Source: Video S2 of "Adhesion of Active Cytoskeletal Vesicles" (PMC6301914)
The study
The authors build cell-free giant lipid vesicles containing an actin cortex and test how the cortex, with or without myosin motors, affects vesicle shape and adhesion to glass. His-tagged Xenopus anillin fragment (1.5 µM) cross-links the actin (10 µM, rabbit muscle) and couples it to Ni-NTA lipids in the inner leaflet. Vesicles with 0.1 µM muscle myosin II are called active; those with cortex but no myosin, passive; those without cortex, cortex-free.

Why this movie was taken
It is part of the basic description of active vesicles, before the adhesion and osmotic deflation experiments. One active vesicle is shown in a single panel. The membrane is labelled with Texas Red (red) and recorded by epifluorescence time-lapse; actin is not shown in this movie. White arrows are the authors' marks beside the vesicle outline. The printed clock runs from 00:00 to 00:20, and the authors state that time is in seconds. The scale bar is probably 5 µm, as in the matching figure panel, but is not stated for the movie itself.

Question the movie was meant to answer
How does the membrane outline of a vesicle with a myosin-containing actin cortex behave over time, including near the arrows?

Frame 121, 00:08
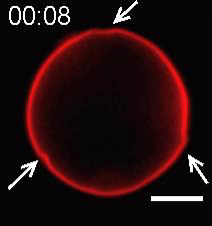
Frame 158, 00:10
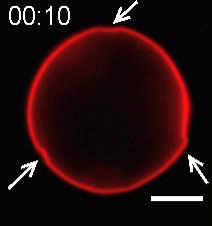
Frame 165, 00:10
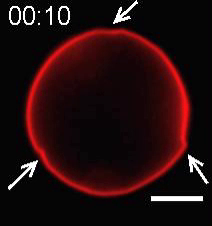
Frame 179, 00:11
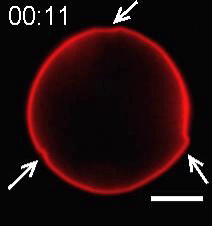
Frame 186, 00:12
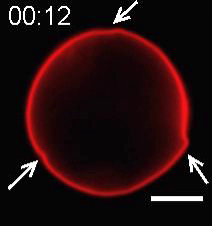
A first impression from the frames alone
Slow loading and abrupt release: stick-slip-like behaviour of held membrane folds. Seen: the lower right fold develops from a corner over several seconds and deepens strongly until about 00:13, then opens to an almost straight wall within about 0.2 s just after 00:17. The lower left notch lasts more than 13 s, fades slowly, then flattens within about half a second before 00:14. Established: a tense fluid bilayer relaxes micrometre-scale kinks quickly once nothing holds them. Inference: load builds in the actin shell until anillin cross-links or Ni-NTA anchors fail together, and the bilayer then snaps smooth. The fast step would report bond failure and the slow step loading by motors or by shell elasticity. There are only two events, and a fold tilting out of focus could mimic either.

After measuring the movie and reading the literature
A sudden fold release that is not sudden
A membrane fold that seemed to load slowly and snap open actually closed no faster than it formed, and looked abrupt because the whole vesicle turned by about five and a half degrees at the same moment.

The first reader saw two membrane folds on an active vesicle that seemed to load slowly and release abruptly, and read this as failure of cross-links or anchors.

The folds are real but small. The lower-right fold deepens from about 0.2 to 1.5 pixels, near 0.15 µm, mostly over 4.8 s. The lower-left notch is 0.04-0.1 µm deep and lasts nearly 14 s.

The abrupt opening at the lower right does not hold up. The notch does open: hull depth falls from 1.23 to 0.59 pixel around 17 s. But it falls no faster than it rose: the largest changes over 20 frames are +0.66 and -0.66 pixel, over 10 frames +0.53 and -0.54. It takes 35 frames to climb from a quarter to three quarters of full depth and 56 to come back. The first reader's own refutation criterion, equal formation and release times, is met by this one fold.

Why did it look sudden? During those frames the whole outline turns. Four of four sectors that exclude the fold rotate 4.5-7.5 degrees in the same sense, carrying the fold about 0.8 µm along the rim away from the fixed arrow. In the laboratory frame this is the largest change of the movie, 1.26 pixels rms; it drops to 0.30 when the rotation is removed. That residual does not show the fold was kept: a synthetic complete filling of the notch leaves 0.38 pixel. My first report overstated this point.

The cause of the turn and of the opening is untested. The turn is about 3.5 times the thermal expectation, so gentle flow or contact is plausible. Tilt of the fold out of focus would reduce its depth, and depth loss goes with turning, but weakly and in one vesicle. Continued cortex remodelling, the authors' view, fits equally well.

One measurement favours the first reader. The left notch's final loss, -0.53 pixel in 10 frames, is about twice its fastest growth, +0.27. It is one event near the measurement floor and coincides with a turn of about 2 degrees. It does not establish stick-slip.

The authors already report vertices that appear and disappear in this movie and draw a sliding-bundle scheme. Under osmotic load they describe abrupt steps for passive vesicles and continuous change for active ones. Cortex detachment and rupture are known in actomyosin liposomes that bleb. No other movie opened can test the claim.

What remains is a caution: timing of rim features, and fixed-line kymographs, should be corrected for vesicle rotation.

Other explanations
(1) Slow loading then anchor/cross-link failure (first reader). FOR: LL final loss about twice as fast as its fastest growth (1 of 2 folds); real half-opening of LR. AGAINST: LR fall no faster than rise; fall starts about 2 s before the supposed snap (depth 1.49 at frame 221, 1.19 at frame 241); no actin channel. Probability 0.10.
(2) Out-of-plane tilt through focus. FOR: LR depth falls most in the windows with the fastest turning (correlation of depth change with |rotation| -0.56, overlapping windows, one vesicle, so weak); 6 deg of tilt would lift an equatorial point about 0.8 µm (inference); surface glow moves in other rim sectors. AGAINST: rim width steady at frames 240-270; no z data. Probability 0.45 as main cause of the depth loss.
(3) Continuous cortex remodelling, as the authors say. FOR: similar rise and fall rates. AGAINST: no passive comparison here. Probability 0.40.
(4) Recoil turning the vesicle. FOR: coincidence. AGAINST: internal forces alone should not give a free vesicle net rotation (established physics). Probability 0.03.
(5) Splice or compression: no repeats, no background jump. Probability 0.02.

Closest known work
Nearest: PMC6301914 (opened), same movie, vertices appearing and disappearing. Left as new: only rise/fall rates and the rotation, a measurement caveat.
PMC12139798 (opened, passages): actomyosin liposomes where blebs begin by cortex detachment or rupture; same failure idea, but outward blebs with actin imaged.
PMC11236970 (opened, passages): myosin deforms liposomes; cross-linker unbinding and severing discussed as stress relaxation; no fold release in passages read.
PMC6018151 (opened, passages): contractile actomyosin sheets buckle; no membrane.
PMC10043271: search abstract only. The authors' earlier cytoskeletal-vesicle paper (ref. 18) did not appear in searches and was not read.

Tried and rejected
My first reading, that the LR snap is almost wholly rotation with the fold preserved, was rejected: the fill-to-hull control shows contour residual and relief slope cannot tell a filled notch from a kept one, and hull depth halves. Left-sector rotation after frame ~284 was discarded (fit at its bound). LL sigmoid fit poorly constrained (8.5 s). Frame differencing of mmc5 was inconclusive. Elsewhere in the movie turns of opposite sign up to about -7 deg/s occur without LR loss, but the -7 figure includes a noisy bottom sector.

